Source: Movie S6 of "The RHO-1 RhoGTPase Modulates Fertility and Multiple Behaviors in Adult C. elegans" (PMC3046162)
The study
The authors use transgenes to raise or lower RHO-1 (the single worm RhoA) signalling in adult C. elegans, mostly switched on by heat shock, and examine behaviour, fertility and anatomy.

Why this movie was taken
It is one of a set of ovulation recordings comparing genotypes and heat-shock conditions. Adult hermaphrodites carry nzIs1, a heat shock-inducible transgene for constitutively active RHO-1(G14V); here they were not heat shocked. Worms were paralysed with tricaine and tetramisole for 30 min, mounted on agarose pads and filmed with a 40x objective. The image is a single greyscale panel, apparently transmitted light, with no fluorescent marker described. Two worm-body profiles lie side by side; nothing is labelled, and whether they are two animals is not stated. Methods give one image every 3 s for 45 min; the file has about 450 distinct frames, fewer than expected, so the exact frame interval is unsure. No clock or scale bar.

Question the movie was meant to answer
What do the oocytes, gonadal sheath and spermatheca do during the recording, and does ovulation occur?

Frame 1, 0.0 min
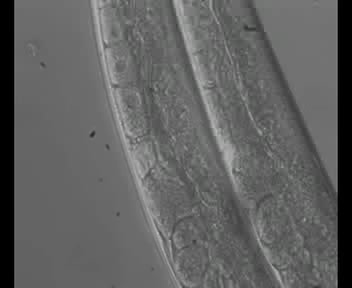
The adult hermaphrodite gonad works as an assembly line: oocytes mature in single file, and the one nearest the spermatheca is ovulated first. Known from other work, sperm-derived MSP triggers oocyte maturation and stronger contractions of the myoepithelial sheath, which pulls the dilating distal spermatheca over the oocyte. Fertilisation occurs inside, then the spermatheca squeezes the zygote into the uterus. Sheath and spermatheca both rely on actomyosin contractility, which RHO-1 promotes through Rho kinase. Without heat shock, nzIs1 should be largely silent, so this recording tests ovulation at baseline, apart from any promoter leak and the effects of the paralysing drugs.

In the more clearly focused profile, large oocytes are stacked along one body wall, separated by transverse boundaries, and at least one still shows a rounded nucleus. Beyond them lies a short, paler compartment with an irregular border, probably the spermatheca, followed by a broad granular cell or embryo, then rounded, sharply outlined embryos in the uterus. Those embryos imply that ovulation and fertilisation succeeded before filming. The neighbouring profile has a similar rounded embryo, but its oocyte–spermatheca junction is less clear. A single frame cannot show whether the sheath is contracting or an oocyte is about to enter.

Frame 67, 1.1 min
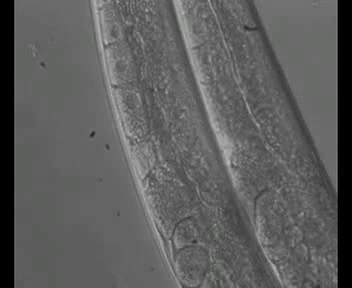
Neither gonad ovulates over this first minute. In the clearer profile, the oocytes keep their single-file order and their boundaries stay in place, and no cell enters the pale compartment that is probably the spermatheca. The oocyte beside it still has a rounded nucleus, lying toward its distal side, away from the spermatheca. In other wild-type recordings, breakdown of this nucleus and rounding of the oocyte are the first visible signs of ovulation (PMC5148669), so this oocyte is probably still short of overt maturation.

The neighbouring gonad does move. Its oocyte row slides distally by about an eighth of an oocyte's length, and the uterine embryo slides with it, slightly farther, while the body wall stays put. A sheath squeeze would displace oocytes without carrying the uterus, so gut or residual body-wall tension pulling the organs along the body is more likely. The embryo's shouldered outline becomes crisper as it moves, which probably reflects a new optical section. A quiet minute is normal between ovulations and says little yet about RHO-1 or drug effects.

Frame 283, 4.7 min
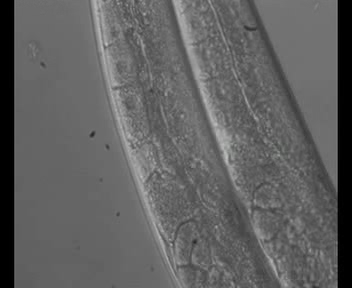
The gonads stay between ovulations while the clearest changes occur among the embryos in the uterus. In the neighbouring profile, the elongated embryo probably cleaves: a notch marks its wall side by about 2.0-2.3 min, then a transverse boundary spans the cell by about 2.8 min and persists, leaving two rounded compartments. In other work, an actomyosin furrow driven by RHO-1 separates daughter cells this way. This profile's oocytes and embryo also continue their shared distal slide, fast until about 1.8 min and slower afterwards, so a changing optical section could contribute.

In the clearer profile, the arched transverse boundary below the curved embryo margin swings to oblique between about 1.7 and 2.1 min, then nearly lengthwise by about 3 min. Blastomeres dividing or rotating within the eggshell would explain this, so some outlines I earlier called embryos may be single blastomeres.

No oocyte crosses into the putative spermatheca, and the oocyte row holds its order. The nearest oocyte keeps its rounded nucleus throughout, so envelope breakdown has not begun.

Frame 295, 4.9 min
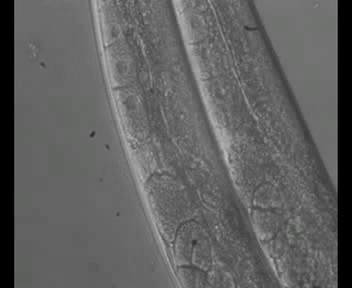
The oocyte next to the putative spermatheca is still in the clearer profile's row and has probably not begun overt maturation. Its rounded nucleus stays visible throughout these seconds, still toward the distal side, and nuclei farther up the row remain too. Outlines across both worms change sharpness together at 4.8 min, which reflects image quality and not a change in the cells. An intact nucleus suggests that ovulation is not imminent, although a single optical section cannot exclude early changes in the envelope.

The sheath neither displaces the oocytes nor draws the spermatheca over the first one. In the neighbouring profile, the transverse embryonic boundary persists through the change in sharpness, supporting a real cell interface. The oblique boundaries that become clearer below it appear with the same abrupt change, so they are not evidence of new cleavage.

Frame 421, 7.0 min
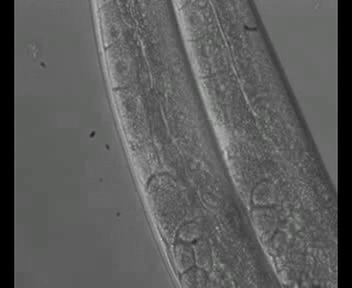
The uterine embryo in the clearer profile is probably cleaving. At 4.9 min a lengthwise boundary already divides its lower part, running down from a dark point; from about 5.6 min a transverse boundary emerges from that point toward the body wall, and by 6.3 min it closes off a rounded upper cell. The interface below then bends into a peak, leaving cells packed much like the diamond of a four-cell embryo. Because these interfaces form over about a minute while oocyte boundaries stay put, cytokinesis or the blastomere shifts that follow it fit better than refocusing alone. This supports my earlier suspicion that some outlines here are single blastomeres. In other work, RHO-1 drives the actomyosin furrow, so cleavage would suggest that this machinery still works in the embryo under anaesthetic.

The granular cell nearer the spermatheca, perhaps a zygote, gains a smoother, more domed margin, possibly through cortical rounding. No oocyte enters the spermatheca; oocyte nuclei remain discernible, and the sheath makes no sustained squeeze.

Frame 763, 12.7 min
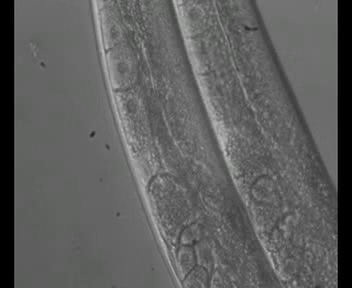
The gonad remains between ovulations while the embryos keep changing. In the clearer profile, the oocyte beside the putative spermatheca still has a rounded nucleus toward its distal side, so meiotic maturation is probably not yet overt. Wild-type gonad arms typically ovulate roughly every 20-25 min, making this wait unremarkable. No sustained sheath squeeze appears, and nuclei farther up the row sharpen as well, so their clarity is probably optical.

In the cleaving embryo, the lower cell pushes a broader dome between its neighbours, and a rounded nucleus becomes distinct in the wall-side blastomere. This fits an interphase cell after division, with contacts still adjusting.

In the neighbouring embryo, the upper cell's flat lower interface turns curved and fainter from about 8.9 min, leaving a nearly circular outline by 12.7 min. Cortical tension may be rounding this cell, perhaps before mitosis, but rotation or a different optical section could look similar, especially as the interfaces below also fade.

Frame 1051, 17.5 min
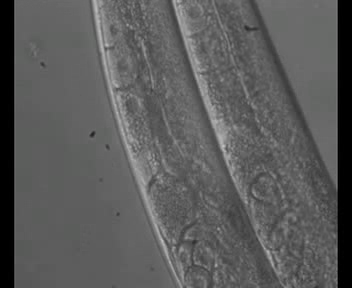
Ovulation is still on hold at 17.5 min, while the uterine embryos keep changing their cell contacts. In the clearer profile, the oocyte beside the putative spermatheca keeps a discernible nucleus. The next oocyte's nucleus fades more, so the blurring again looks optical rather than like envelope breakdown in the first oocyte. The oocyte boundaries hold their places, with no sustained sheath squeeze or entry into the spermatheca.

In the cleaving embryo, a faint interface extends inward from the dark cell junction by about 15 min, and an oval cell becomes distinct below it. The lowest cell's margin also looks rounder. This could be a newly formed contact or further blastomere packing, although focus may contribute. The granular cell nearer the spermatheca loses its smooth dome, so the rounding I noted earlier was not lasting.

In the neighbouring embryo, the nearly circular cell becomes more angular and notched from about 16.7 min. No furrow crosses it, which weakens my suggestion of pre-mitotic rounding and favours shifting contacts or rotation.

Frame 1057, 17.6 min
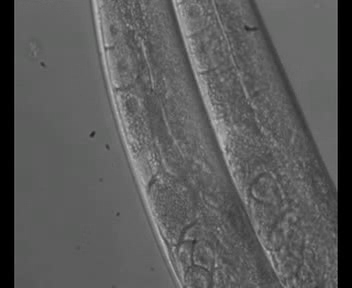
Neither gonad ovulates in these few seconds, and the system is essentially unchanged. In the clearer profile, the oocyte beside the putative spermatheca keeps its rounded nucleus. Its boundary with the next oocyte stays in place, so envelope breakdown and sheath-driven entry are still not apparent.

In the neighbouring profile, a transverse boundary between two cells along the body wall becomes crisper, as does a short interface across the gut-side line. A nucleus farther up that row softens at the same time. Because these structures sharpen or blur without moving along the body, a slight change in focal depth fits best. A small sheath or body-wall twitch could cause such a shift, but no squeeze is resolved. The sharper boundary does support a single-file oocyte row in this profile too.

The uterine embryos keep the same blastomere arrangement, and the notched cell in the neighbouring embryo shows no furrow.

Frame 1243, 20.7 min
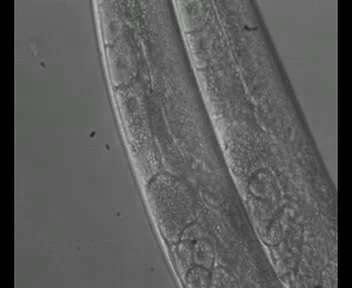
Neither gonad ovulates by 20.7 min; the clearest change is in the granular cell on the uterine side of the putative spermatheca. Its uneven, dented upper margin fills out from about 19.2 min into a smooth dome. This is the second doming, so the shape looks reversible. If the cell is a one-cell zygote, RHO-1-dependent cortical ruffling followed by smoothing could explain it, as known from other work, but no pronuclei identify its stage. Pressure from neighbouring tissue could also contribute.

In the cleaving embryo, the upper cell's oblique margin becomes rounder and the cell below it shows a clearer outline, consistent with continued blastomere packing rather than a new furrow. The neighbouring embryo keeps its notched cell.

The nearest oocyte still has its nucleus. At about 20 min the neighbouring profile's oocytes and embryo dip briefly toward the uterus, then jump distally together by about a tenth of an oocyte's length, while the body walls stay put. Oocytes and uterus move as one, so a pull on the whole organ, from gut or body-wall muscle that has escaped paralysis, fits better than sheath contraction.

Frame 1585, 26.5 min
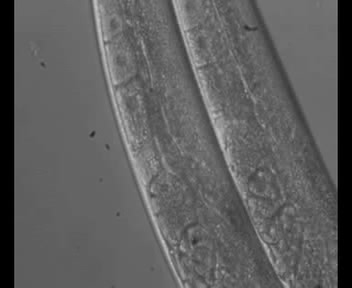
The granular cell beside the putative spermatheca is very probably a one-cell zygote, fertilised before filming. Its smooth dome becomes uneven from about 21.7 min, and notches appear along its wall side, including one near mid-cell from about 23.5-24 min. From about 25 min a small, dark, granule-free disc lies at its spermathecal end, and by 26.5 min it has moved inward from the cortex. It resembles the oocyte nuclei in texture and is probably the maternal pronucleus, since the oocyte's trailing end faces the spermatheca after ovulation. In other work, the cortex contracts as the pronuclei form at the two ends, about 25 min after fertilisation (PMC2323969). RHO-1-driven actomyosin would produce these notches, so its cortical contractility appears to work under the drugs.

The oocyte still awaiting ovulation keeps its place and its rounded nucleus, with only a modest loss of contrast after 25 min. No sheath squeeze or spermathecal entry follows. The neighbouring profile makes another small distal jump near 24.2 min, oocytes and embryo together.

In the cleaving embryo, lower contacts become hard to follow while its curved upper margin persists, so no new division can be confirmed.

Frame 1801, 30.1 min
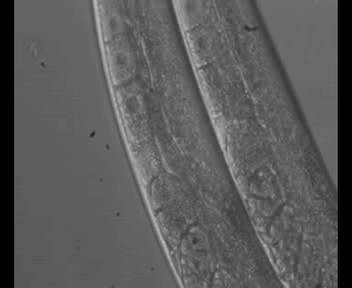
The zygote beside the putative spermatheca now carries two pronuclei. The dark disc near its spermathecal end does not vanish; it creeps toward the uterine end by about a tenth of the cell's length, while the end behind it rounds into a smooth dome by 28.3 min. From about 27.5-28 min a second, rounded, granule-free disc becomes distinct near the uterine end and stays there. It is probably the paternal pronucleus, because sperm usually enter at the leading end of the oocyte. The wall-side indentation midway along the cell deepens by 29-30 min. In other work, cortical contraction culminates in such a pseudocleavage furrow as the maternal pronucleus migrates (PMC2323969), so this cell shows active actomyosin contractility.

The nearest oocyte is still waiting, with its rounded nucleus and its boundaries in place and no sheath squeeze or spermathecal entry.

In the cleaving embryo, a transverse interface becomes distinct below the upper cell from 28.9 min, possibly a new contact, while the curved margin flattens. The neighbouring embryo's rounded cell becomes more angular as the interface beneath it straightens, consistent with contact remodelling.

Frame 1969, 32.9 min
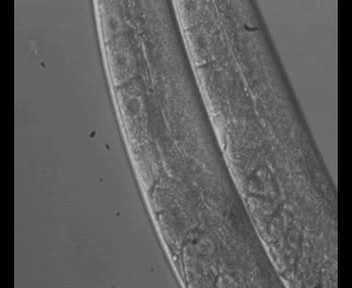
The two pronuclei of the zygote meet while ovulation stays on hold. From about 30.5 min the disc that began near the spermathecal end speeds up, covering roughly a third of the cell's length by about 32 min, and joins the round disc already lying in the uterine half. In other work, the maternal pronucleus crosses slowly, then makes a fast final run lasting tens of seconds as the sperm asters pull it in (PMC5838244), and meets its partner in the posterior half of the cell (PMC2323969). The uterine half is therefore probably posterior. The wall-side indentation is still deep and never crosses the cell, as expected of a pseudocleavage furrow and not a true division.

Between about 31.2 and 31.9 min the putative spermatheca and the zygote jerk a short way toward the uterus, while the oocyte row hardly moves. A small contraction of the spermatheca or uterus, or a shift of the embryos below, could cause this; no oocyte enters. The first oocyte keeps a distinct nucleus.

In the cleaving embryo, the transverse interface I called a possible new contact fades, so it was probably not a completed division. A round, nucleus-like area emerges beside the dark spot by 32.9 min.

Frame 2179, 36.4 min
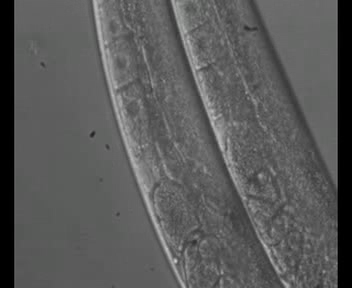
The zygote's furrow relaxes after its pronuclei meet, while ovulation remains on hold. Between about 32.5 and 35 min the joined dark discs move back together toward the middle of the cell by about an eighth of its length. Over the same period the wall-side indentation shallows, the kinked end rounds by about 34.6 min, and one continuous oval margin remains by 36.4 min. In other work, the pseudocleavage furrow relaxes as the pronuclei meet, and the pair then centres and rotates to set the first division axis (PMC2323969). The order matches here, so the indentation was almost certainly pseudocleavage and not a fixed cell border.

The first oocyte holds its place and keeps its rounded nucleus to 36.4 min, with no sustained sheath squeeze or spermathecal entry. The putative spermatheca and zygote slide a little farther toward the uterus from about 35.7 min.

In the cleaving embryo, the cell beside the dark spot becomes clearly rounded above branching contacts, supporting a multicellular embryo without showing a new furrow.

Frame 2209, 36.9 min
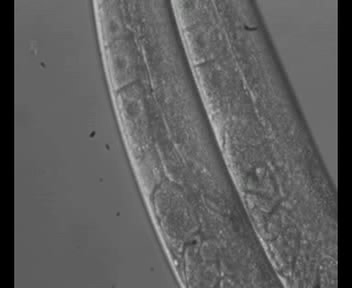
The gonads are still between ovulations. The clearer profile's first oocyte keeps a rounded nucleus throughout the half minute, and its boundary with the next oocyte stays in place, with no sheath squeeze or spermathecal entry.

The neighbouring profile makes its sharpest movement so far: near 36.6 min its oocyte boundaries and the embryo's branching interfaces jump distally together by a little over a tenth of an oocyte's length. Sheath contraction alone would not be expected to carry uterine embryos too, and a focus change would not slide everything along the body. Residual gut or body-wall activity under the paralysing drugs fits best. The embryo's contacts keep their arrangement, so this is displacement without new cleavage.

In the zygote, a darker round area with a partial rim stands just on the uterine side of mid-cell at 36.9 min. This is probably the paired pronuclei after they met and moved inward, with their envelopes not yet fully gone.

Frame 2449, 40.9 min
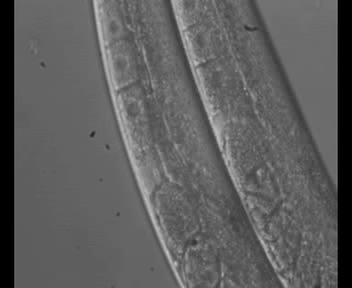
The clearer profile's first oocyte is still held before overt maturation: its rounded nucleus and its boundary with the next oocyte persist to 40.9 min, and no sheath squeeze or spermathecal entry follows. If the time labels are right, this wait now exceeds the roughly 20 min between ovulations reported for wild type (PMC6473838), so the pause I called unremarkable at 12.7 min is now longer than expected. The paralysing drugs or weak sperm signalling could slow the cycle; promoter leak is possible, but nothing here isolates it.

In the zygote, the round area formed by the paired pronuclei loses its edge by about 38.5-39 min, leaving a diffuse, granule-poor zone. After pronuclear meeting, nuclear envelope breakdown on entry into mitosis would be the expected cause, although no spindle is resolved. A faint transverse line near 40 min does not persist, so no cleavage can be claimed.

In the cleaving embryo, the cell below the dark spot gains a continuous curved margin from about 38.9 min, replacing the branching contacts. Cortical rounding or blastomere rotation could do this. In the neighbouring embryo, the main interfaces persist, with only slight changes at their junction.

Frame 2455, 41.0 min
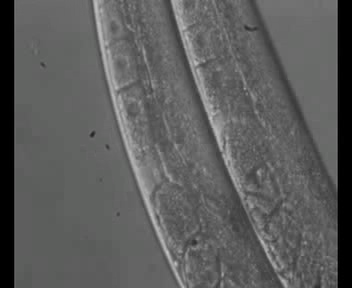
Neither gonad changes visibly over these few seconds, and ovulation remains on hold. In the clearer profile, the oocyte beside the putative spermatheca keeps its rounded nucleus and its boundary with the next oocyte, so overt maturation still seems not to have begun. The second oocyte's nucleus loses some definition, but fine texture softens elsewhere at the same moment, so this is probably image quality rather than envelope breakdown.

In the neighbouring embryo, the branching interfaces keep their positions and junctions, with no furrow or shift of contacts. The granular cell and the rounded cell below the dark spot also hold their outlines. Blastomere reshaping here has taken a minute or so to become visible, so stillness over a few seconds does not mean the embryos have arrested. A strong ovulatory sheath squeeze could displace oocytes within seconds, and none appears.

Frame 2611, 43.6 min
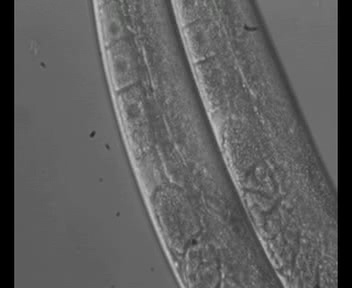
Neither gonad ovulates by 43.6 min. In the clearer profile, the first oocyte keeps its rounded nucleus and its boundary with the next, and nothing enters the putative spermatheca. The hold before overt maturation therefore extends almost to the end of the recording, while the embryos keep changing shape. That argues against a general halt of cell activity under the drugs, but does not identify why maturation is delayed.

In the neighbouring embryo, the long transverse interface persists while the angular contact below it bends into a smoother curve by 43.6 min, and a small round body above becomes better outlined. Blastomeres adjusting their contacts would explain this, though sharper focus contributes and no furrow is seen. The oocyte boundary in that profile edges distally along with the gut line, so passive tissue movement fits better than a sheath squeeze.

In the cleaving embryo, the smooth margin below the dark spot becomes more uneven, suggesting that its rounding was temporary.

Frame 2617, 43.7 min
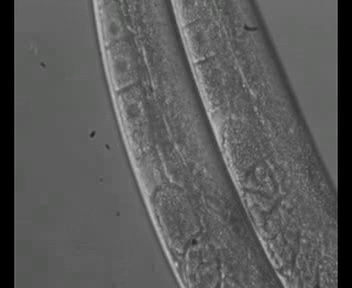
Neither gonad changes visibly over these few seconds, and ovulation remains on hold. In the clearer profile, the first oocyte keeps its rounded nucleus and its boundary with the next, and the pale compartment that is probably the spermatheca stays empty of any incoming oocyte. The neighbouring profile's oocyte boundaries also hold, although its spermathecal junction is too poorly resolved to follow as confidently. No rapid sheath squeeze interrupts the pause, and the embryo interfaces keep their arrangement.

The zygote remains a smooth oval without a visible cleavage furrow. In other work, pseudocleavage, prometaphase, metaphase and the end of cytokinesis follow one another at intervals of about 3-4 min (PMC2323969). The furrow-like indentation here was deepest near 30-31 min, so by the time labels a first division would be expected by about 40-43 min. It may have been slowed by the drugs or lie outside the optical section. Alternatively, the labels may stretch real time; at 3 s per frame only about 6-7 min would have passed, and no furrow would yet be due.

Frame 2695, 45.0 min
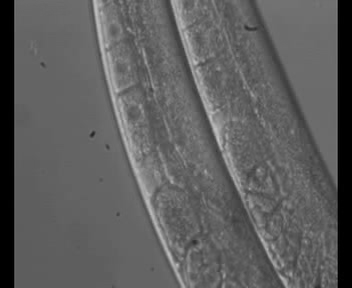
The recording ends with ovulation still on hold. In the clearer profile, the first oocyte keeps a rounded nucleus, offset away from the spermatheca, and its boundary with the next holds; no sheath squeeze follows and nothing enters the putative spermatheca. Overt maturation therefore probably never began here. The neighbouring oocyte row also holds, though its spermathecal junction is less clear.

The zygote remains a smooth oval without a furrow, although its pronuclei met well before. Its granules and the neighbouring embryo's interfaces sharpen and soften from frame to frame without lasting rearrangement, so this is optical and not renewed contractility.

Without heat shock, the quiet sheath could reflect weak sperm signalling, the paralysing drugs or promoter leak, and this movie alone cannot separate them. One caution on my 40.9 min note: if these 450 or so frames were really taken every 3 s, the pause lasted only about 22 min, close to a normal ovulation interval. The zygote's own timetable fits that shorter scale slightly better, or a slowing by the drugs. The uterine embryos show only that this system ovulated before filming.

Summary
In the adult gonad, oocytes queue in single file, and the one beside the spermatheca should mature, be pushed and drawn in by sheath and spermatheca, be fertilised and pass to the uterus. Here that line stays paused. In the clearer profile, the first oocyte keeps a rounded, distally offset nucleus from 0.0 to 45.0 min. The uterus is more active. The granular cell next to the spermatheca is very probably a one-cell zygote: its cortex ruffles from about 21.7 min, a mid-cell indentation deepens to 29-31 min, two pronuclei are visible by about 28 min and meet near 32 min, and the pair then moves toward the cell's middle as the indentation relaxes by about 35 min. No cleavage furrow follows by 45.0 min. Another embryo probably cleaves at 5.4-6.3 min, and the neighbouring embryo at 2.0-2.8 min. The neighbouring profile's whole gonad and uterus slide distally, fastest before 1.8 min and then in jumps near 20, 24, 36.6 and 42 min. At 3 s per frame, all times would be roughly halved.

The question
Mostly answered for the clearer profile: no ovulation. The first oocyte never loses its nucleus, and nothing enters the pale compartment that is probably the spermatheca. In the wild-type recording of the same set, played over the same 45 min, an oocyte loses its nucleus, enters and exits. The oocyte row here moves between frames about half as much as in that recording and less than a fifth as much as after heat shock, so the sheath is quiet at baseline, although weak contractions could be missed. The neighbouring profile shows no oocyte entry either, but its spermatheca is less well resolved. The embryos imply ovulation before filming. If the true duration is about 22 min, one quiet interval is close to normal (PMC6473838 gives about 20 min). This control alone cannot show whether drugs, sperm signalling or promoter leak delayed ovulation.

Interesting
First, the zygote shows the known order of ruffling, pseudocleavage, pronuclear meeting, and furrow relaxation with centration (PMC2323969). RHO-1-dependent cortical contractility therefore seems to work in the embryo while the sheath is quiet. Confidence is high for the migration and moderate for the pronuclear identities. Labelled histone and myosin would confirm them.

Second, the zygote can act as a clock. Its fast pronuclear run lasts about 1.5 labelled min, against tens of seconds in other work (PMC5838244), and no first cleavage is seen 14 labelled min after pseudocleavage, against about 10 min expected. Either the drugs slow it, a furrow lies out of plane, or the frames were 3 s apart. Confidence is low to moderate. The original acquisition times would decide.

Third, the two profiles' organs move in opposite directions along the body while debris and body walls stay put: the neighbouring oocytes end about three quarters of an oocyte's length farther distal, whereas the clearer profile's spermatheca and zygote shift toward the uterus, with a jerk at 31.2-31.9 min. Stage drift cannot do this. Gut pressure, residual muscle activity or uterine contraction could. Confidence is high for the movement, low for the cause. Tracking labelled sheath, gut and muscle would test it.

